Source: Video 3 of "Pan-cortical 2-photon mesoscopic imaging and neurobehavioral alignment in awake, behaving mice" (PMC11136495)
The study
The authors develop head mounts, cranial windows and analysis methods for imaging neural activity over most of the mouse dorsal and lateral cortex, and for relating it to behaviour.

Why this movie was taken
Sensory mapping sessions help align each brain to a standard cortical map. This is one-photon widefield imaging of a GCaMP6s mouse (calcium sensor in excitatory neurons) in the dorsal mount, under 2–3% isoflurane. Top left: dF/F (fluorescence change over baseline) at each pixel for a single trial, blue low to red high on the colour bar, seen from above (A anterior, P posterior, L left, R right; midline vertical near centre). Dashed circle: putative right primary visual cortex (V1). Top right: full-field black-and-white pattern shown on the left side; its small corner box is a timing marker. Bottom: mean dF/F (%) inside the circle over 2 s; dashed vertical line at 1 s, stimulus onset; the stimulus then stays on. Recorded at 50 Hz, shown at 0.5x speed. An overlay, labelled as such, replaces the single trial with the mean of 33 responses. No spatial scale is given.

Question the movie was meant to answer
Does cortical fluorescence change around a visual stimulus, and if so where and when?

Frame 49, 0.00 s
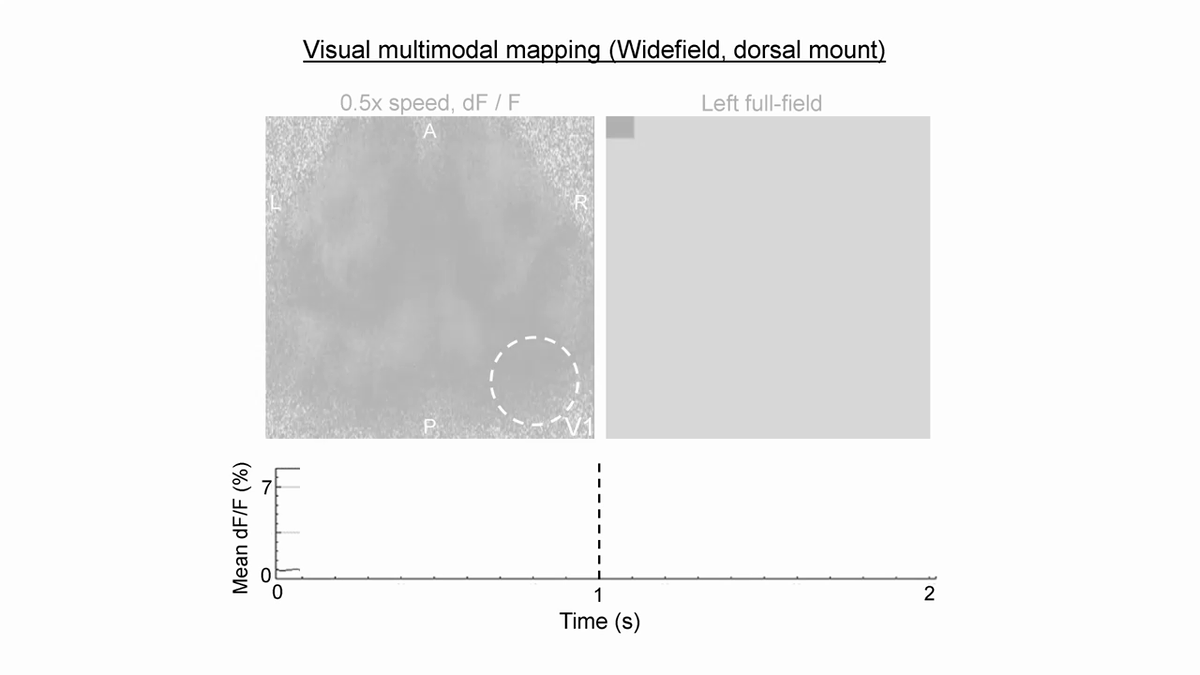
The dorsal cortex of this mouse is a sheet of interconnected areas, seen here through the window in both hemispheres. Its excitatory neurons carry GCaMP6s, which brightens when spiking lets calcium into the cell, so each pixel pools the cell bodies, dendrites and axons of many neurons and often several cortical layers. GCaMP6s is slow: in other work it rises over roughly a hundred milliseconds or more and decays over longer, so the signal will lag and smooth the spikes. Without a haemodynamic correction mentioned, blood-volume changes could also contribute.

A pattern in the left visual field drives the retina, then the thalamus (lateral geniculate nucleus), and most of this input crosses to right V1, the circled posterior-lateral region. The experiment asks whether V1 responds, how soon, and whether activity spreads to other areas. Isoflurane removes most behaviour-related activity but also dampens cortical responses and can favour slow, synchronous fluctuations.

At this point the cortex is unstimulated: the screen is blank, and V1's trace has just begun, nearly flat at under 1% dF/F. The single-trial map and trace seem to show the size of each change without its sign, so a bright patch may lie above or below baseline. Faint patches elsewhere, roughly similar in the two hemispheres, probably reflect spontaneous activity, although the faded opening image prevents reading their amplitude.

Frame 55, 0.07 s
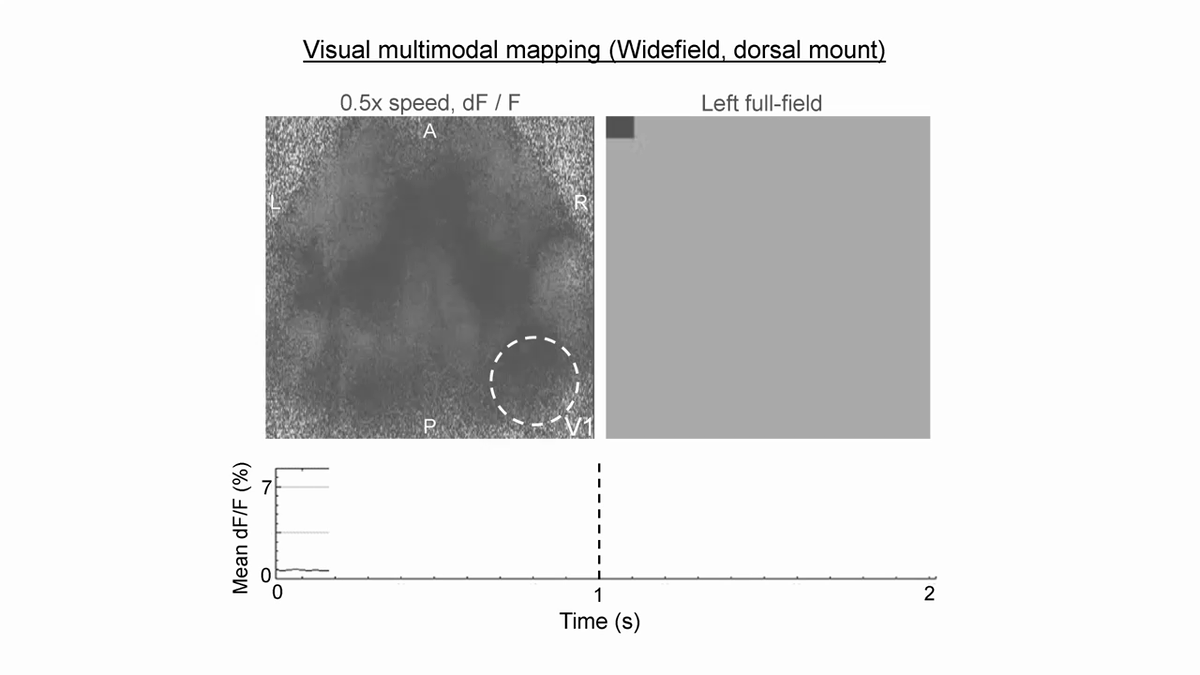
V1 is still at its unstimulated baseline: the screen remains blank and the circled mean stays flat, just under 1% dF/F, to about 0.16 s on the trial's own clock. The input neurons of V1 have had nothing new to relay, so this steadiness gives the baseline against which any evoked rise must be judged.

Outside V1 the cortex is not silent. Its regional pattern rearranges within roughly a tenth of a second: the anterolateral patches become less distinct, a patch stands out in right lateral cortex ahead of V1, and broad bands take similar shapes on both sides of the midline. Such partial mirror symmetry would fit spontaneous activity coordinated through the corpus callosum or shared thalamic input, as reported in other widefield work under anaesthesia, though shared blood-volume changes could contribute. Because the image is still fading in without its colour scale, I cannot say which regions are rising or falling.

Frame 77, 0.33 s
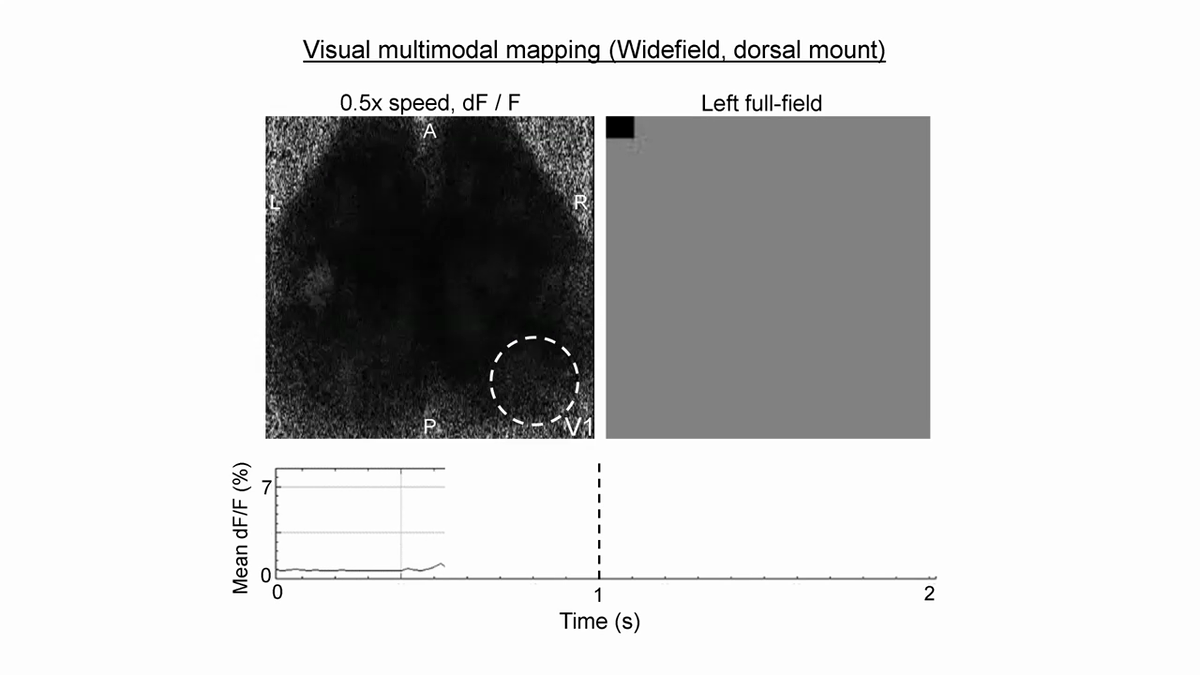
V1 is still without visual drive, but its baseline is no longer perfectly flat. The screen stays blank to about 0.52 s on the trial clock. The circled mean holds near 0.7% dF/F until about 0.4 s, then edges to roughly 1% and starts to turn down. With onset half a second away, this cannot be a visual response. It is probably a small spontaneous fluctuation, though noise or blood volume could contribute.

Elsewhere the cortex quietens. Paired posterior bands beside the midline fade first. The right lateral patch ahead of V1 outlasts them, then weakens as a patch at about the mirror position in the left hemisphere becomes clearer and persists. These may be matching sensory areas, probably somatosensory, sharing spontaneous activity through callosal or thalamic links, but one trial cannot show that the right patch drives the left. Part of the overall darkening since the last note is the end of the fade-in, not lost activity.

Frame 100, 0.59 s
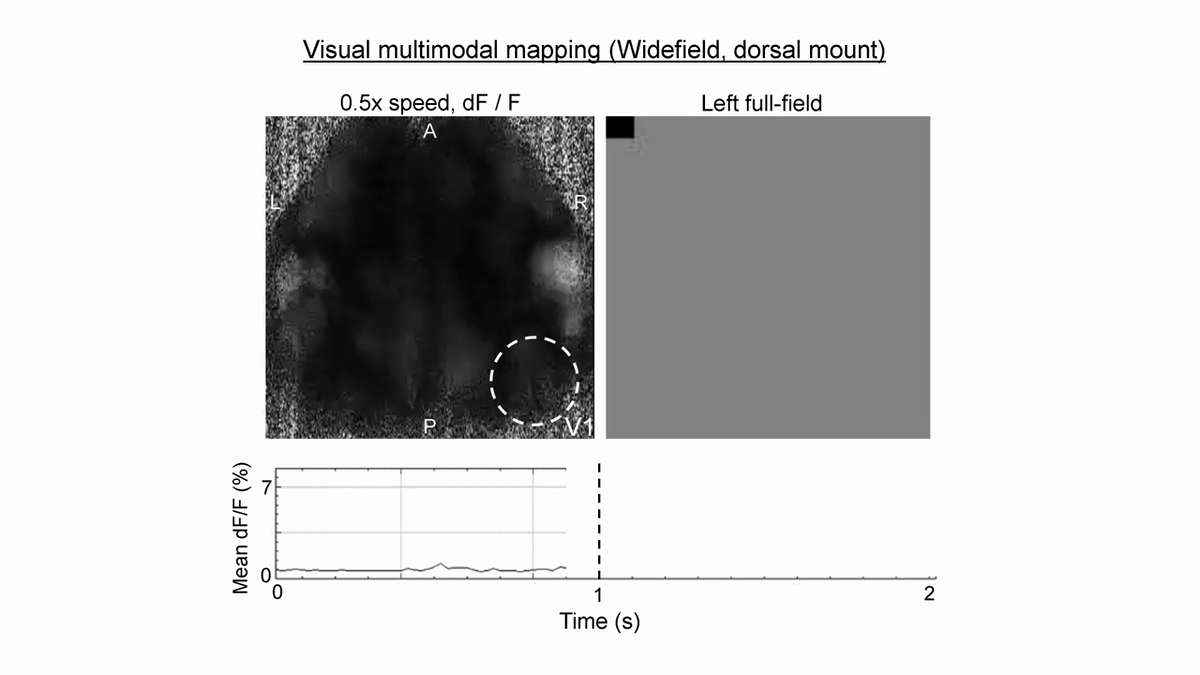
V1 stays at baseline while the wider cortex keeps fluctuating. The screen is blank to about 0.90 s on the trial clock, and V1's earlier bump has subsided from roughly 1.1% to about 0.7% dF/F, with only small wiggles since. It was therefore not the start of a sustained rise.

The quiet spell was brief. The left lateral patch and a posterior midline region become clearer, the patch peaking near 0.65 s. Paired anterolateral zones, probably frontal motor areas, then stand out in both hemispheres from about 0.74 to 0.82 s and weaken. By 0.90 s the right lateral patch is strongest, at about 3.4%, with a fainter left partner. Because left now precedes right, the reverse of before, a fixed right-to-left drive looks less likely; shared, imperfectly synchronised input is a better guess. The anterolateral zones drop from about 2% to under 1% within 50 ms, faster than GCaMP6s usually decays. Since the display hides the sign, these may be areas returning upward from below baseline rather than activity decaying; motion or noise may also contribute, especially near the streaked lateral edges.

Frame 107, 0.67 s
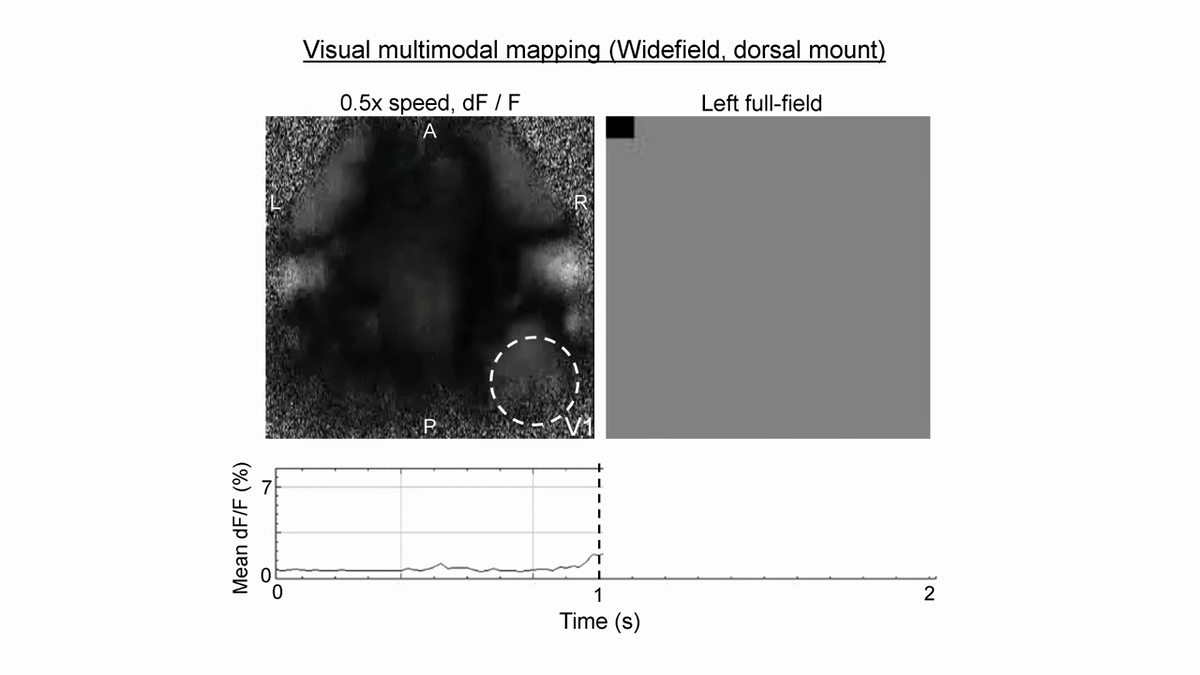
V1 departs from its baseline before the stimulus appears. The circled mean stays near 1% dF/F to about 0.95 s on the trial clock, then reaches roughly 2% by the 1 s line, about twice the earlier bump, while the screen is still blank. The change is strongest at the circle's anterior edge and within it, with no equally clear partner in left posterior cortex. Retinal and thalamic relay takes tens of milliseconds in mice, and GCaMP6s adds further lag, so this cannot be a visual response. It is probably a spontaneous event in or near right V1. Because the display seems to give size without sign, V1 could be rising or sinking below baseline.

Other areas change too. The right lateral patch intensifies and its left partner strengthens to match, then both ease slightly; a broad central change recedes toward the midline as both anterolateral zones strengthen. Narrow dark bands now separate these zones, as expected if neighbouring areas swing to opposite sides of baseline and pass through zero between them. This again fits shared, loosely synchronised bilateral activity.

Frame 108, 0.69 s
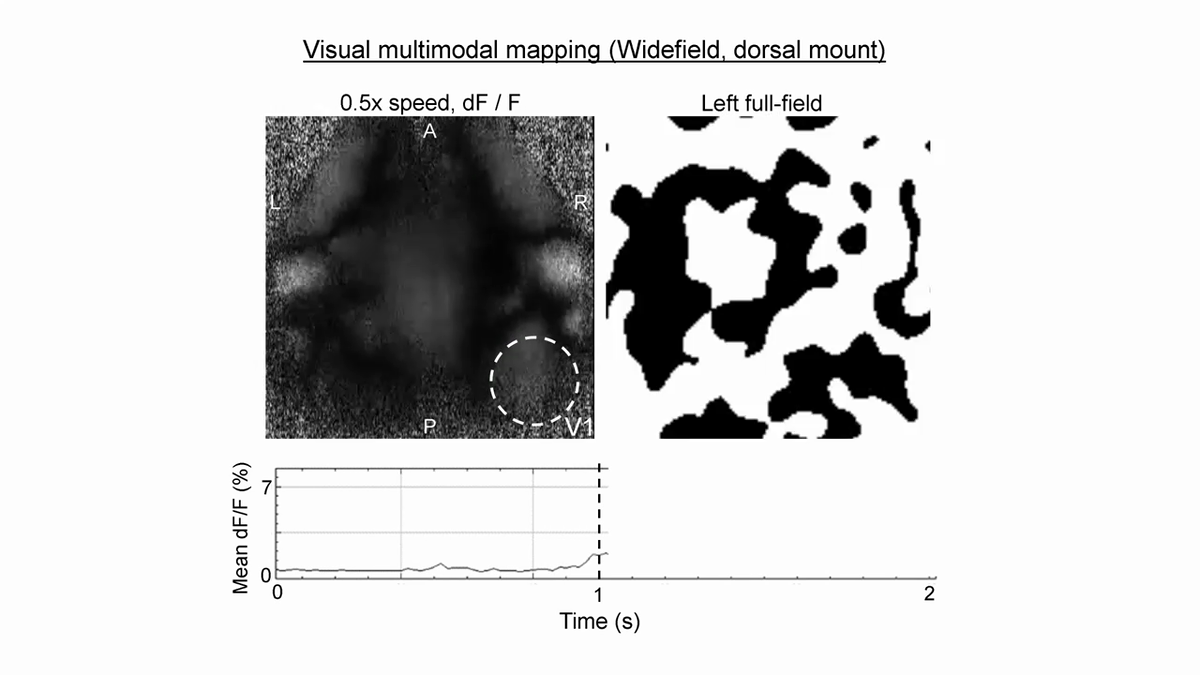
The visual pathway now receives its stimulus, but V1 shows no added response yet. The screen changes from grey to irregular black and white patches, so ON and OFF pathways of the retina should both be driven. The patches' edges have many orientations, which suits a broad population of V1 neurons rather than one orientation-tuned group.

By about 1.02 s on the trial clock, the circled mean has levelled off near 2% dF/F, with little change in its pattern. About 20 ms is probably too short for retinal, thalamic and cortical relay plus GCaMP6s lag; in other work, spikes reach mouse V1 after roughly 40 ms or more. The pre-stimulus change has therefore paused, leaving V1 displaced from baseline as the evoked input approaches, on a side the display does not reveal.

Meanwhile, the central region near the midline brightens and the right lateral patch eases slightly. These changes are also too early to credit to vision and probably continue the spontaneous fluctuations.

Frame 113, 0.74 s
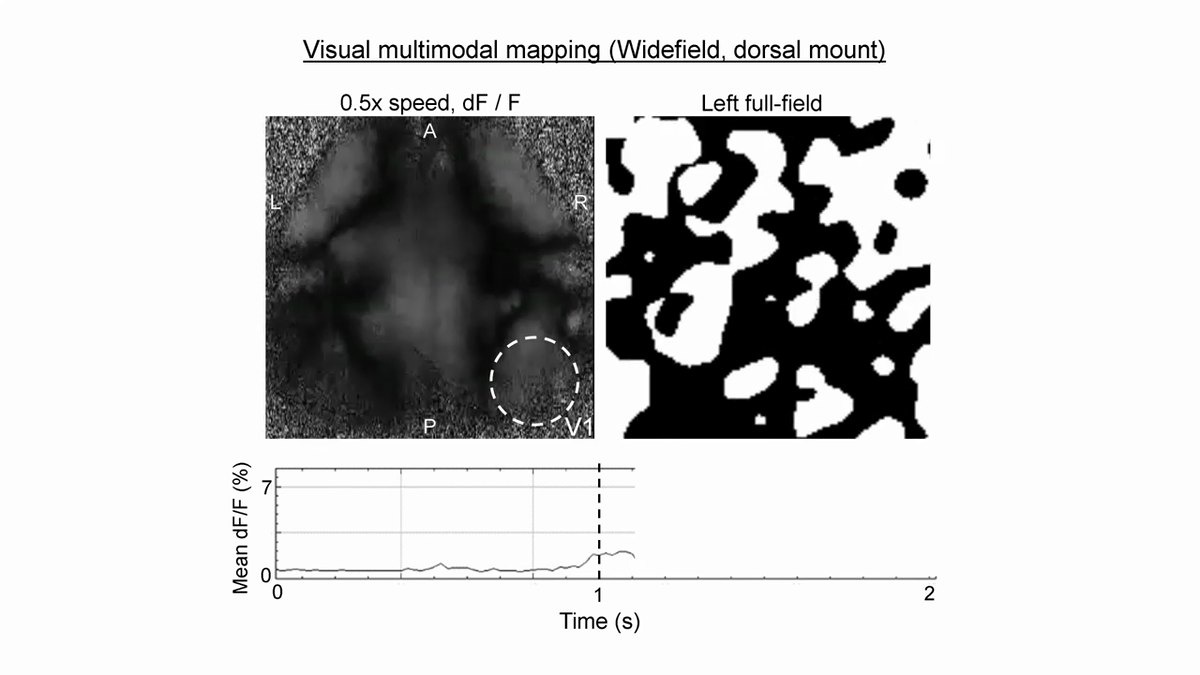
V1 has been under visual drive for about 110 ms, and its signal is just beginning to change. The circled mean creeps only slightly above its pre-stimulus shoulder of about 2% dF/F, then dips to roughly 1.7% by 1.11 s on the trial clock. The dip has two readings: a spontaneous event is fading, or, if V1 was below baseline, this is the first upward turn of its visual response. In other work under isoflurane, mouse V1 responded about 55-75 ms after a visual stimulus (PMC3504086), so with GCaMP6s lag a first visual signal at 90-110 ms is plausible.

The stimulus keeps changing: its patches merge, split and reverse contrast, so retinal and V1 neurons receive fresh ON, OFF and edge signals, which probably limits adaptation.

The strongest changes lie outside V1. Both lateral patches fade almost together, while both anterolateral zones and the central midline region brighten. This bilateral shift does not look like spread from right V1 and probably continues the spontaneous activity. The lateral patches halve within about 80 ms, faster than GCaMP6s usually decays, which would be easier to explain if they were recovering from below baseline.

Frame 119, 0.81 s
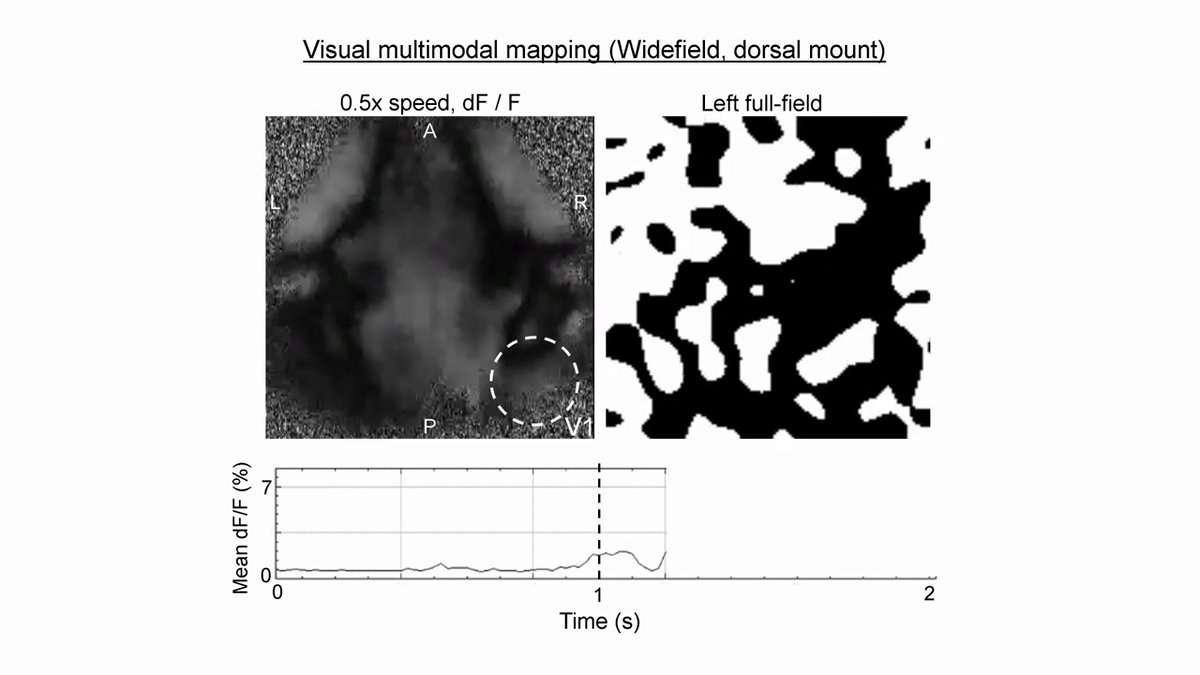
V1 passes through its baseline level and turns sharply upward, probably as its visual response takes hold. The circled mean falls to about 0.7% dF/F near 1.16-1.17 s on the trial clock, then climbs to about 2% by 1.20 s. The fall, more than 1% in about 70 ms, is too fast for GCaMP6s decay but similar in speed to the rise after it. Both fit one continuous upward change that began near 1.1 s, with V1 starting about 2% below baseline and a display that hides the sign. The pre-stimulus change would then have been a dip, and the visual turn would begin about 100 ms after onset, not 170 ms. A fading spontaneous event followed by a later response remains possible.

The turn moves through V1. Its centre and posterior part reach the floor near 1.15 s and rise first; the anterior part reaches it near 1.20 s, so a dark band sweeps forward across the circle. This is what a zero crossing would look like as the response spreads. Cortex between V1 and the midline, separated from V1 by a dark band until now, joins it, which suggests both are now on the same side of baseline. Both anterolateral zones brighten overall and the left lateral patch reappears, so bilateral background activity continues.

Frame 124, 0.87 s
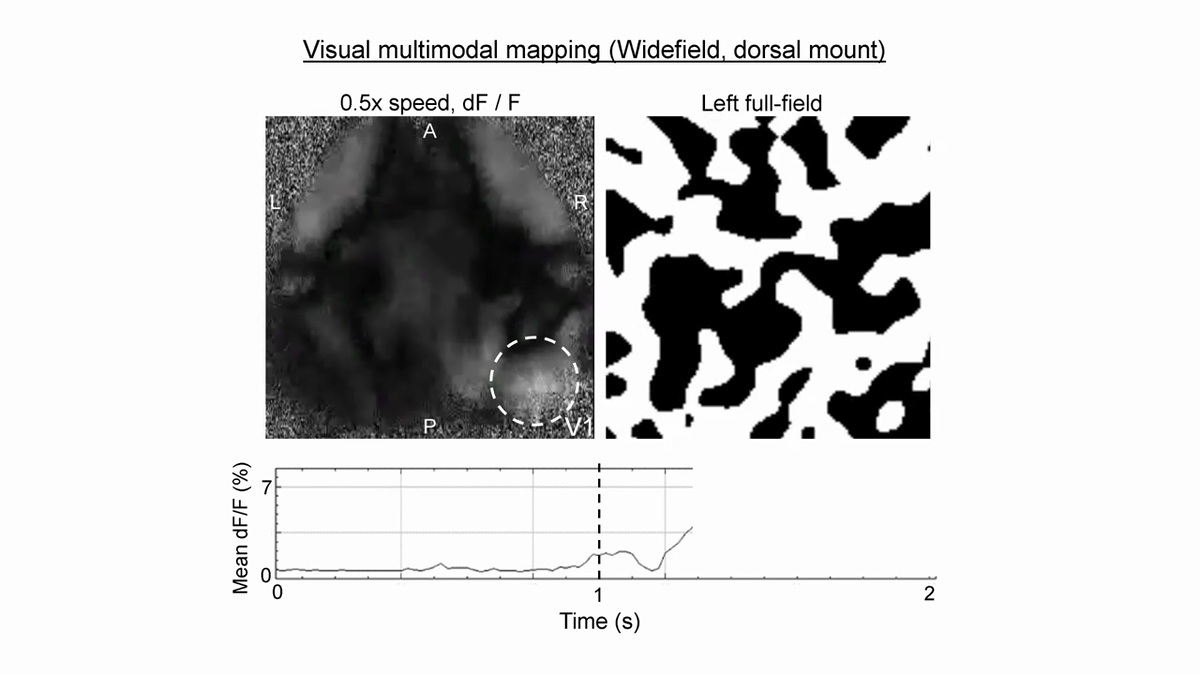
V1 is now probably responding to the stimulus. The circled mean climbs from about 2% to 4% dF/F between 1.20 and 1.28 s on the trial clock, roughly twice the pre-stimulus shoulder. This rise of almost 300 ms after onset fits spikes reaching V1 through the retina and thalamus and driving calcium into excitatory cells, with GCaMP6s summing repeated spiking as the changing pattern keeps supplying input.

The activity is also better localised than before. It builds from posterior-lateral V1 to fill most of the circle, while the anterior rim stays weaker, and left posterior cortex shows no comparable rise, as expected from crossed input from the left field. The central midline region and left lateral patch fade meanwhile, so this is not a cortex-wide brightening. Cortex just medial to V1 remains active, and a small area at its anterolateral edge strengthens; these could be higher visual areas driven by V1, but scattered light could contribute. One trial still cannot exclude a coincident fluctuation.

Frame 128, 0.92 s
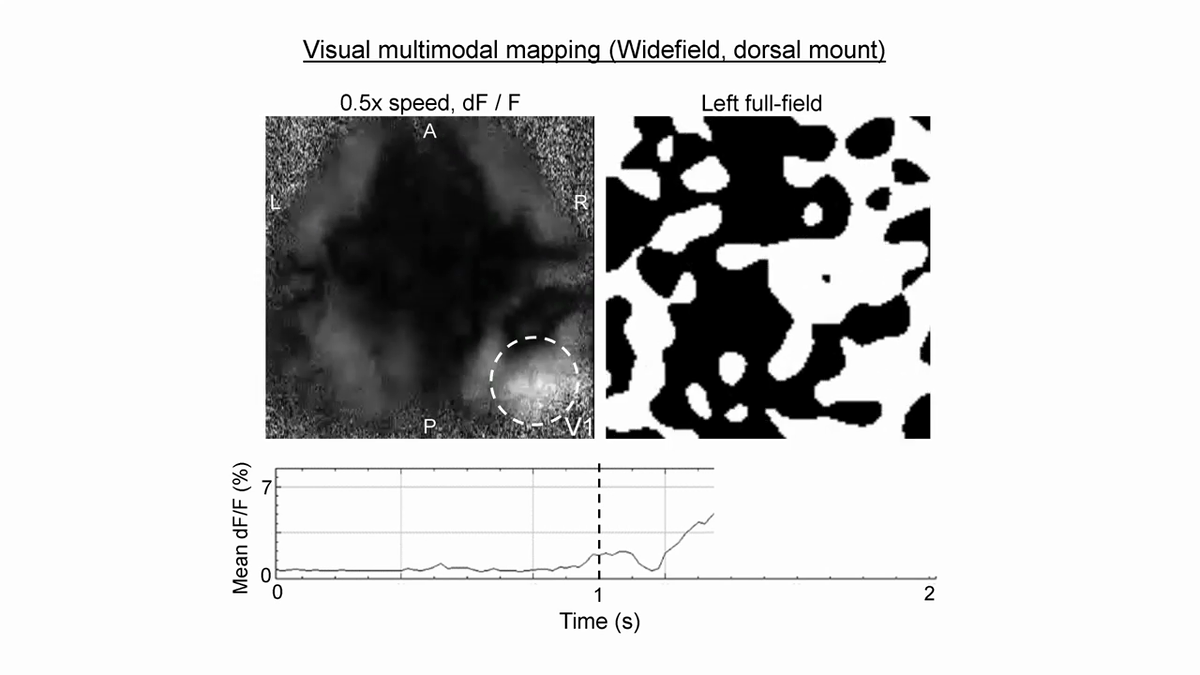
V1's probable visual response keeps building, but more slowly. The circled mean rises from about 4% to 5% dF/F between 1.28 and 1.35 s on the trial clock, about half the previous rate, with a brief hesitation near 1.32 s that is small enough to be noise. V1 neurons are probably still being driven by the changing pattern, and GCaMP6s is still accumulating signal from the earlier spikes. The rise is concentrated in central and posterior-lateral V1, while the anterior rim stays weak, so the active zone may be only part of V1, or the circle may extend beyond it.

The rest of the cortex diverges: the central midline region goes quiet and both anterolateral zones fade, which makes global brightening an even poorer explanation. Left posterior cortex, however, now strengthens as a broad, much weaker patch. This softens the one-sidedness I noted before. It could reflect callosal input from right visual cortex, some light reaching the right visual field, or ongoing spontaneous activity; one trial cannot decide.

